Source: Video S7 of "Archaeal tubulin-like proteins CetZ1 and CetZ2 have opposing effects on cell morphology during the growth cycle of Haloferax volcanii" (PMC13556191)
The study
The authors use deletions, overproduction, point mutants and fluorescent tags to ask what CetZ1 and CetZ2 do in this shape-changing archaeon as a culture grows and enters stationary phase.

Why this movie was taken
It is part of a test of whether each protein's localization depends on the other. Live cells from mid-stationary phase (96 h of culture) lie on an agarose pad. Blue is CetZ1 fused to mTurquoise2 (mTq2), produced from a plasmid. Four panels, each a different strain: top left, wild type with CetZ1-mTq2; top right, ΔcetZ2 (no CetZ2) with CetZ1-mTq2; bottom left, wild type with CetZ1.E218A-mTq2; bottom right, ΔcetZ2 with CetZ1.E218A-mTq2. E218A is a point mutation in the GTPase active site. Wide-field fluorescence, 1 min intervals for 30 min; the printed clock runs 00:00 to 00:30 (h:min). Scale bar length is not stated for the movie (5 µm in the related still figure).

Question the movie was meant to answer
How does CetZ1 fluorescence behave over 30 min in stationary-phase cells, and does this differ with CetZ2 absent or with the GTPase-site mutation?

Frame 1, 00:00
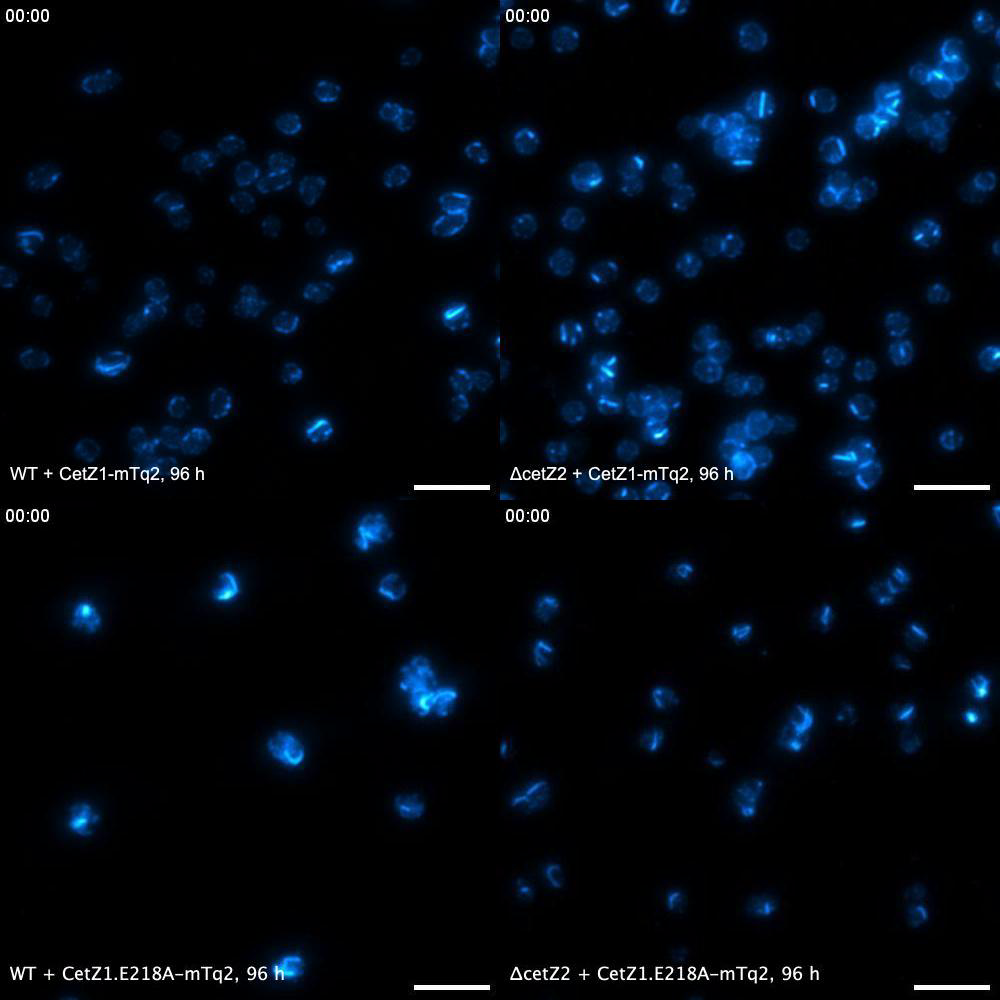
CetZ1 is a tubulin-family protein that, in *H. volcanii*, is known to support the shift from flat, plate-like cells to motile rods. Tubulin-family subunits join end to end with GTP between them, and hydrolysis weakens the contact so that polymers can turn over. E218 lies in the loop expected to catalyse hydrolysis in the neighbouring subunit, so E218A should stabilise assemblies. CetZ2, a paralogue, may influence CetZ1 assembly or position; deleting it tests that.

At 96 h, CetZ1 is already assembled in many cells. In wild type, CetZ1-mTq2 lies mostly in patches and foci around the envelope of round to oval cells, while a minority carry bright bands along or across the body. Without CetZ2, most cells are round with a faint rim and foci, but many hold straight, bright rods, some spanning the cell like a chord, so CetZ1 evidently can form filament-like structures without CetZ2. E218A concentrates in arcs, bars or clumps in nearly every visible cell of both backgrounds, with little even rim signal, as expected if polymer disassembles poorly. Plasmid expression and display scaling could affect brightness between panels. One frame cannot show turnover; the coming minutes will test whether these structures move, remodel or persist.

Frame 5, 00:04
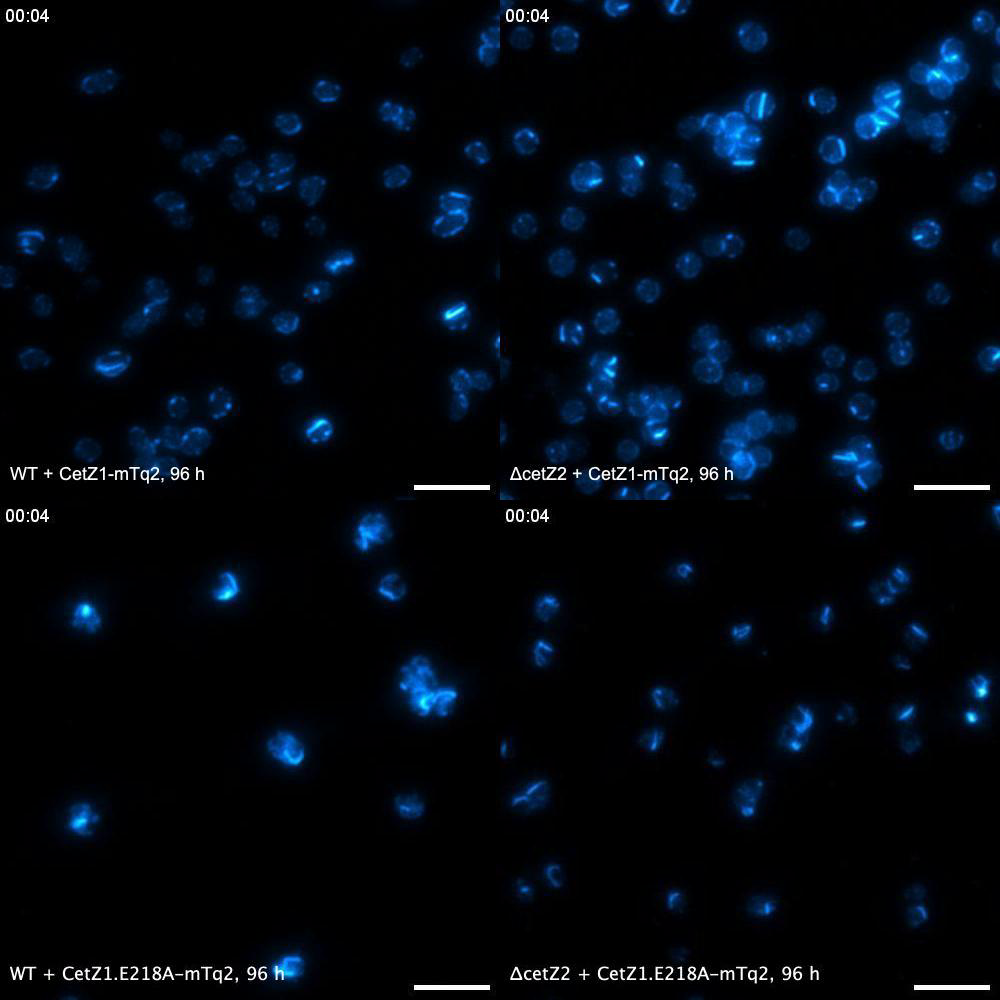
CetZ1 with an intact GTPase site is rearranging in part of its population, while its larger assemblies mostly hold. In wild type, a small cell gains a bright central focus over these minutes, and at one contact in a small group a focus and broken line join into a nearly continuous curved band, so CetZ1 is assembling there; the brightest bands in other cells stay in place. Without CetZ2, most long rods keep their length, but a few short ones are already shrinking: in one isolated round cell a rod loses about a third of its length by 00:04 without getting wider, which fits subunits leaving its ends better than a loss of focus.

E218A arcs, bars and clumps look essentially unchanged in both backgrounds. This fits hydrolysis being needed for remodelling, and CetZ2 is evidently not required to hold the mutant assemblies still. Yet the long rods of unmutated CetZ1 also persist, so an intact GTPase does not guarantee visible turnover in 4 min; bundling or membrane anchoring may stabilise them. Subunits could still exchange within a static rod unseen. Cell shapes do not visibly change.

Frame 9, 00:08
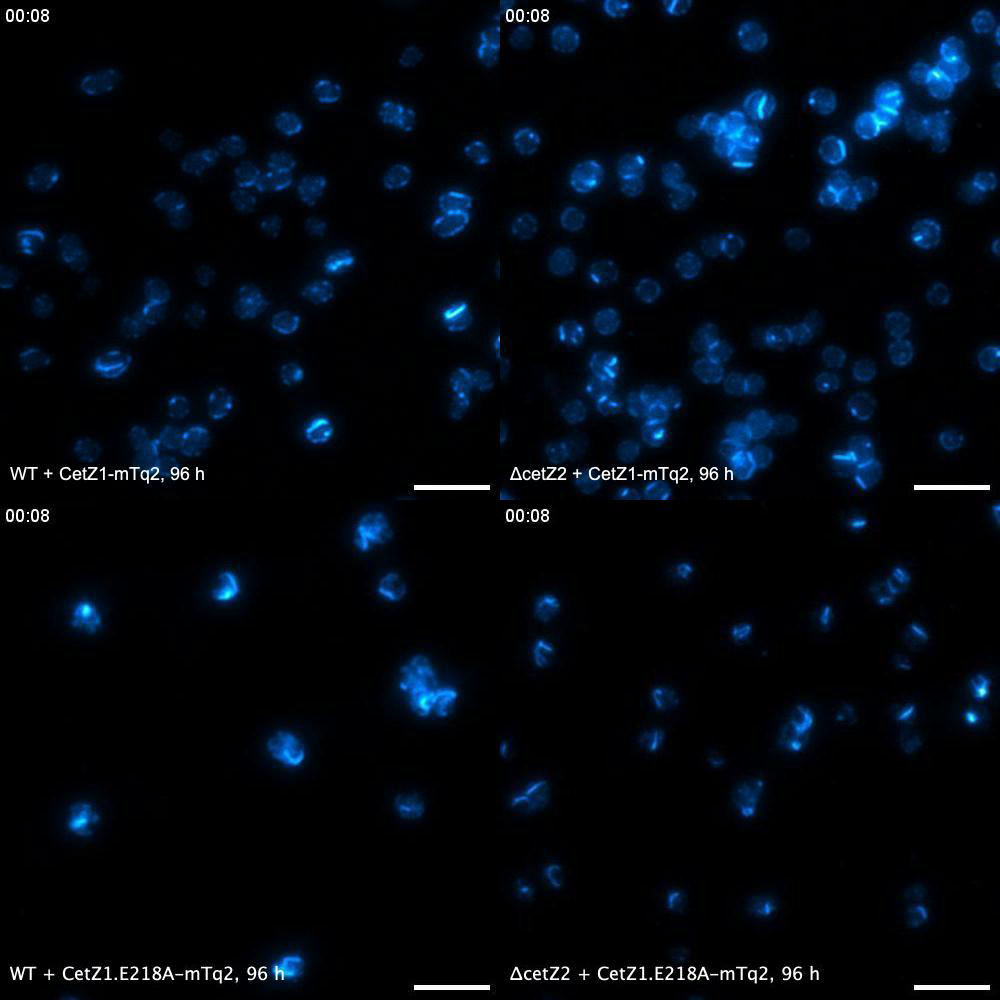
CetZ1 with a working GTPase site keeps remodelling, and the change now reaches some rods. Without CetZ2, a few short rods shrink toward foci over these minutes, as in one isolated round cell whose rod contracts along the rim. One long chord goes from straight to slightly bent, and rods in a crowded cluster change angle. Several other long rods stay put, so simple bleaching is unlikely to explain the selective shortening. Subunit loss from rod ends is a likely cause, though tilting of a rod or cell could also foreshorten it.

In wild type, envelope patches again redistribute: the small cell that had gained a bright focus loses it and shows dimmer patches, suggesting that this assembly was short-lived. Most bright bands persist.

E218A arcs and bars hold their shape and place in both backgrounds. The contrast strengthens the case that hydrolysis enables remodelling, and that CetZ1 can remodel without CetZ2. Round cells stay round, so this rearrangement is not accompanied by visible shape change.

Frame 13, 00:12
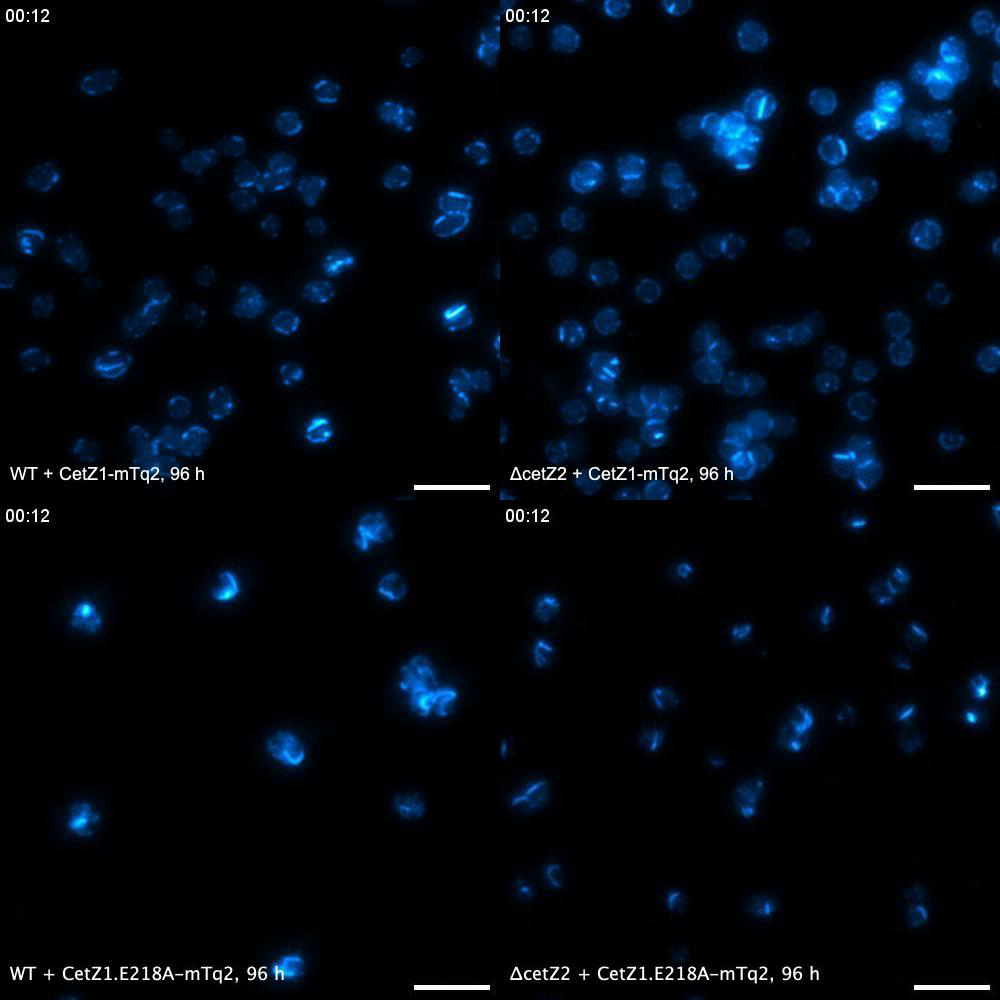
CetZ1 polymer is now collapsing in many cells that lack CetZ2. In these four minutes short rods in at least five isolated ΔcetZ2 cells shrink to a focus or disappear, leaving faint rim signal. They shorten along their length while staying about equally wide, at roughly 2-4% of a cell diameter per minute, so subunits are probably leaving the rod ends; blurring from a focus shift would widen the rods. In one touching pair, the upper cell's bright rod collapses while a band strengthens along the contact, so CetZ1 is being gained at another site as it is lost here. The chord that had bent is straight again but slightly shorter, so it may be disassembling too. In the cell with the V-shaped rods, one arm shrinks to a focus and a separate short bar beside the other arm becomes distinct, giving two parallel bars; the V has not simply closed.

Wild type moves the other way: in one round cell a second arc builds up along the edge opposite its brightest band, which persists, while the touching pair starts to lose the band at its contact.

E218A assemblies again keep their layout with or without CetZ2, still consistent with hydrolysis-dependent remodelling. Cells stay round or oval.

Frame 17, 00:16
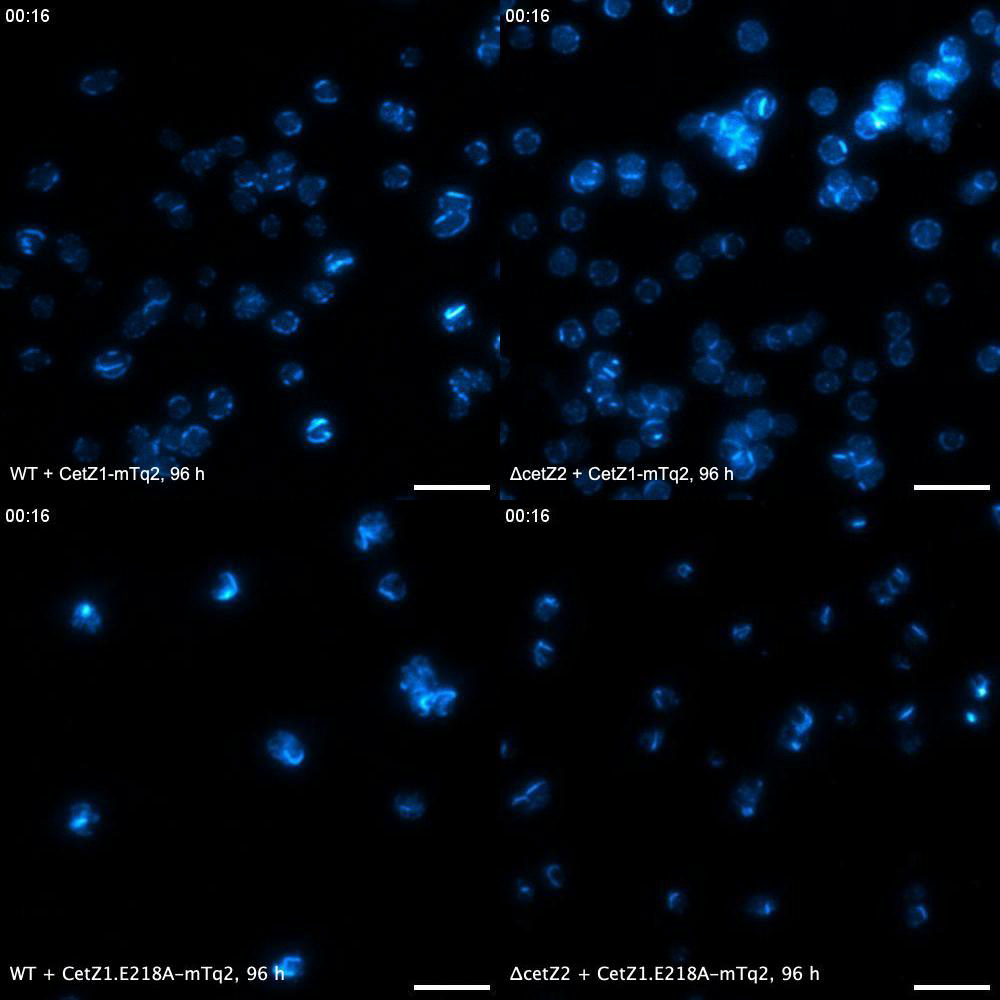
CetZ1 with an intact GTPase site finishes disassembling in several ΔcetZ2 cells. The foci left by short rods disappear in at least three isolated cells, leaving rim signal, and two longer rods, one beneath the upper clump and one at the edge of the lower clump, shorten further. In one cell whose rod vanished, the total signal stays nearly constant while the signal across the body and rim has risen, so its subunits probably redistributed within the cell. By now about half of the prominent rods seen at 00:00 are gone or reduced to a faint spot. The parallel bars in the lower cluster keep their arrangement.

In wild type, the band where the touching pair meet has broken up, while the chord in one partner and the outer arc of the other hold, so an assembly can be dismantled beside stable ones. A second arc in another cell goes on strengthening. CetZ1 therefore remodels with or without CetZ2, but without it loss of rods dominates.

E218A arcs and bars keep their layout in both backgrounds. Those without CetZ2 dim slowly and evenly, as bleaching would produce, which is unlike the one-by-one shortening of the unmutated rods.

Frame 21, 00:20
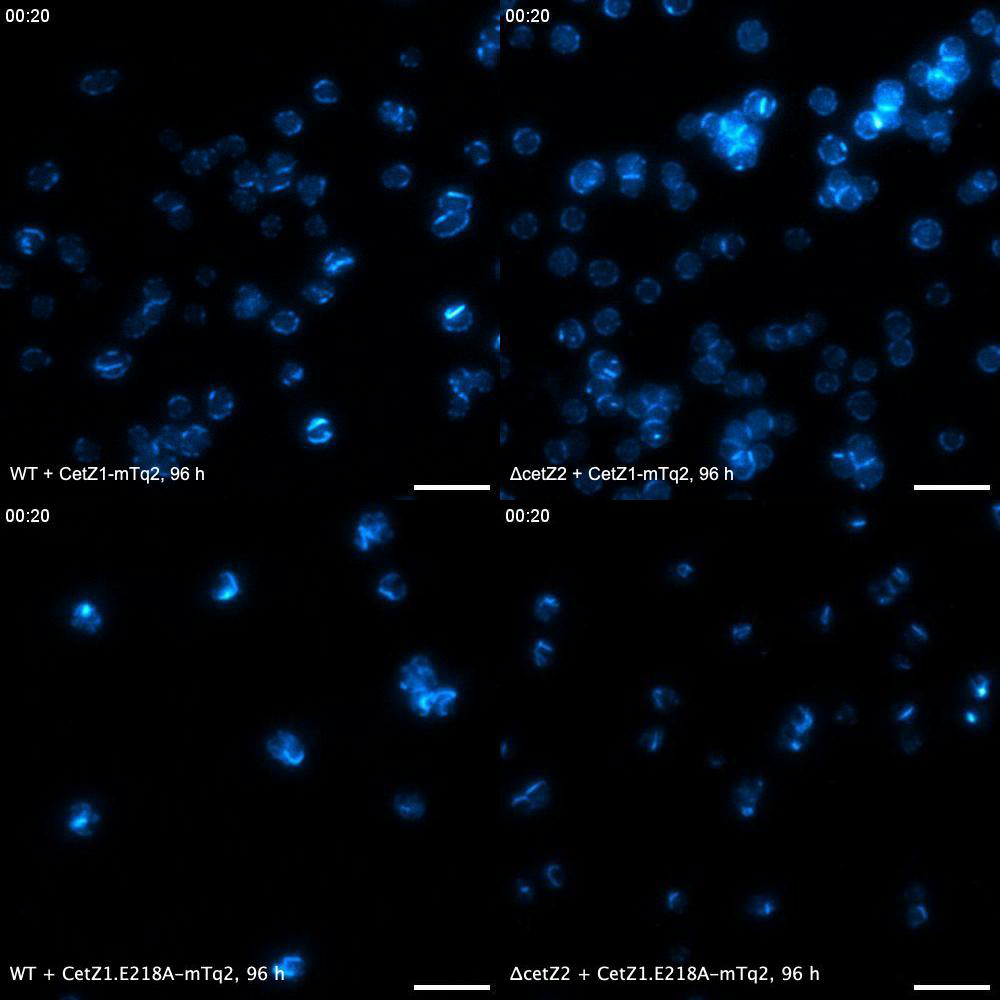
CetZ1 with a working GTPase site is both losing and gaining polymer, so this is turnover rather than one-way decay. Without CetZ2, the isolated round cell beside the upper clumps has a rod on its rim that shortens steadily to about half its starting length by 00:20, keeping its brightness and width, while patches strengthen elsewhere on its rim. Loss from the ends is the simplest reading, since tilt would not be expected to act on so many rods in turn. In two touching pairs the band at the contact remains bright or brightens while the outer rims of the cells change little, which neither uniform bleaching nor a fixed overlap of two envelopes can explain. Net subunit loss at one site and addition at another is likely.

In wild type, parallel bars lengthen and brighten in a crowded group that had mostly foci, and the second arc in one round cell has almost doubled in brightness since the start. A brighter band elsewhere is more broken into segments, and the strongest bars persist. Assembly and loss are therefore visible with or without CetZ2, with assembly more prominent in wild type.

E218A arcs, bars and clumps still hold their layout in both backgrounds, consistent with the mutation blocking hydrolysis-driven disassembly. Cells stay round or oval.

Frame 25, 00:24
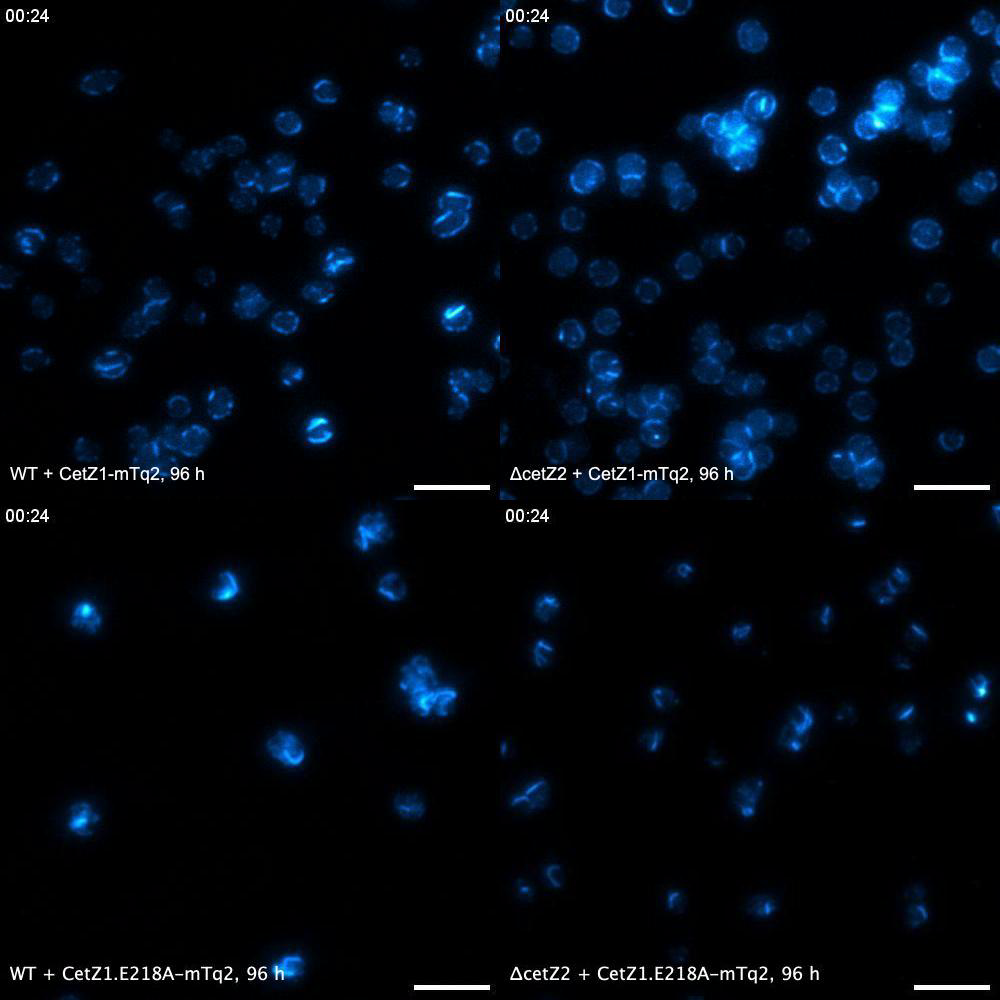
CetZ1 with a working GTPase site goes on losing polymer from the remaining rods, and the pace differs between cells. Without CetZ2, the rod at the edge of the lower clump shrinks by about a quarter, and the chord at the top of the upper clump shortens while an arc strengthens along the rim of the same cell, as if CetZ1 is shifting from a rod across the cell to the envelope. The isolated round cell beside the upper clumps keeps its remaining rim stub almost unchanged, so net loss there has slowed or paused, perhaps because subunit loss and addition now nearly balance. The bands at cell contacts persist. They brightened while neighbouring outer rims did not, so they probably reflect CetZ1 gained at the contact as well as the overlap of two envelopes.

In wild type, the parallel bars in the crowded group remain, envelope patches keep shifting and the strongest bands stay in place, so persistence still favours large assemblies.

E218A assemblies hold their layout with or without CetZ2, and the outlined cells remain round or oval.

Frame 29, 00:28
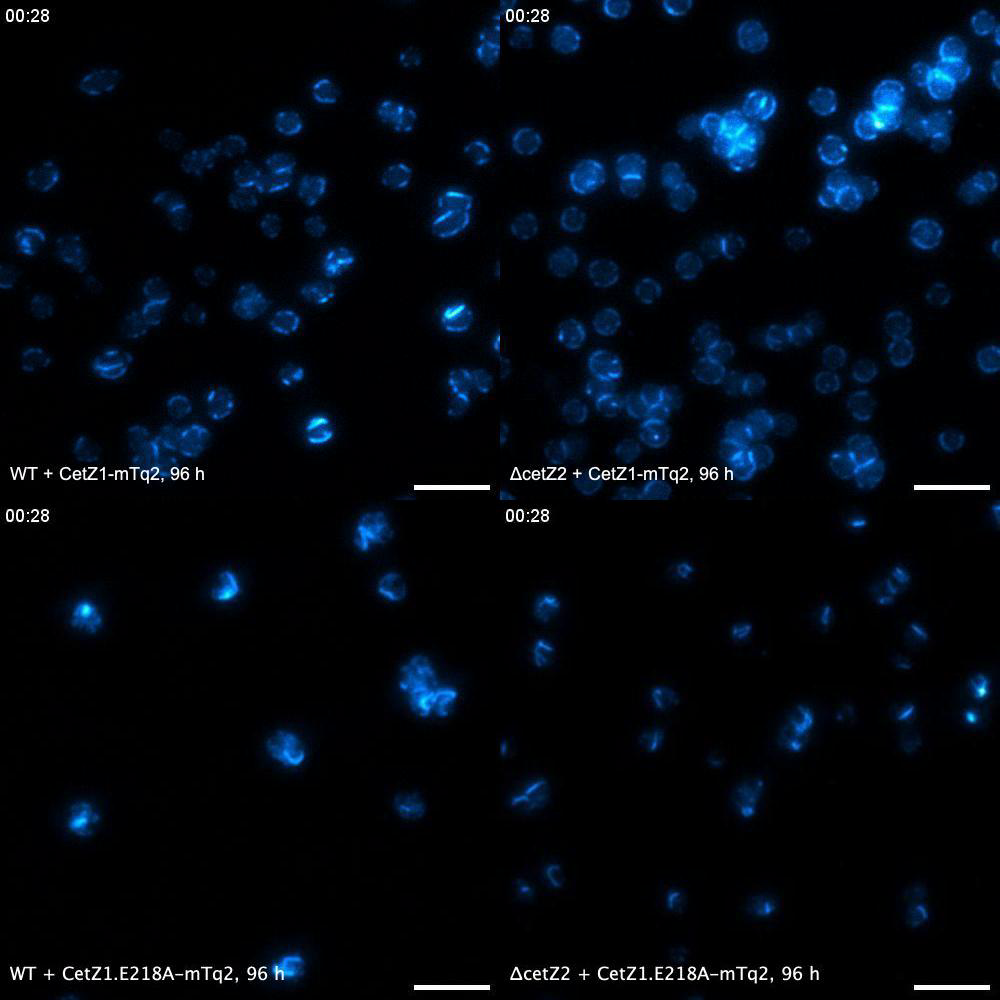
CetZ1 with a working GTPase site leaves only remnants of rods in most ΔcetZ2 cells. The rod at the edge of the large lower clump is now a small focus that dims further but is still present at 00:28, so its disassembly is nearly but not fully complete, while the contact bands in the same clump persist. The chord in the upper clump is less than half its original length and fading as the rim arc beside it stays bright. In the isolated round cell beside the upper clumps the rim stub dims slightly, while arcs on the opposite part of the rim hold or brighten. Such selective loss beside stable or strengthening neighbours fits subunits leaving particular polymers better than bleaching. Bands at several cell contacts persist.

In wild type, rim patches shift and a few bars look more broken up, but the strongest bands and the newly built arcs hold.

E218A assemblies keep their layout in both backgrounds. Over 28 min, whether CetZ1 remodels has tracked the GTPase site, but the direction has differed: rods are mostly lost without CetZ2, whereas wild-type cells keep their bands and add new ones.

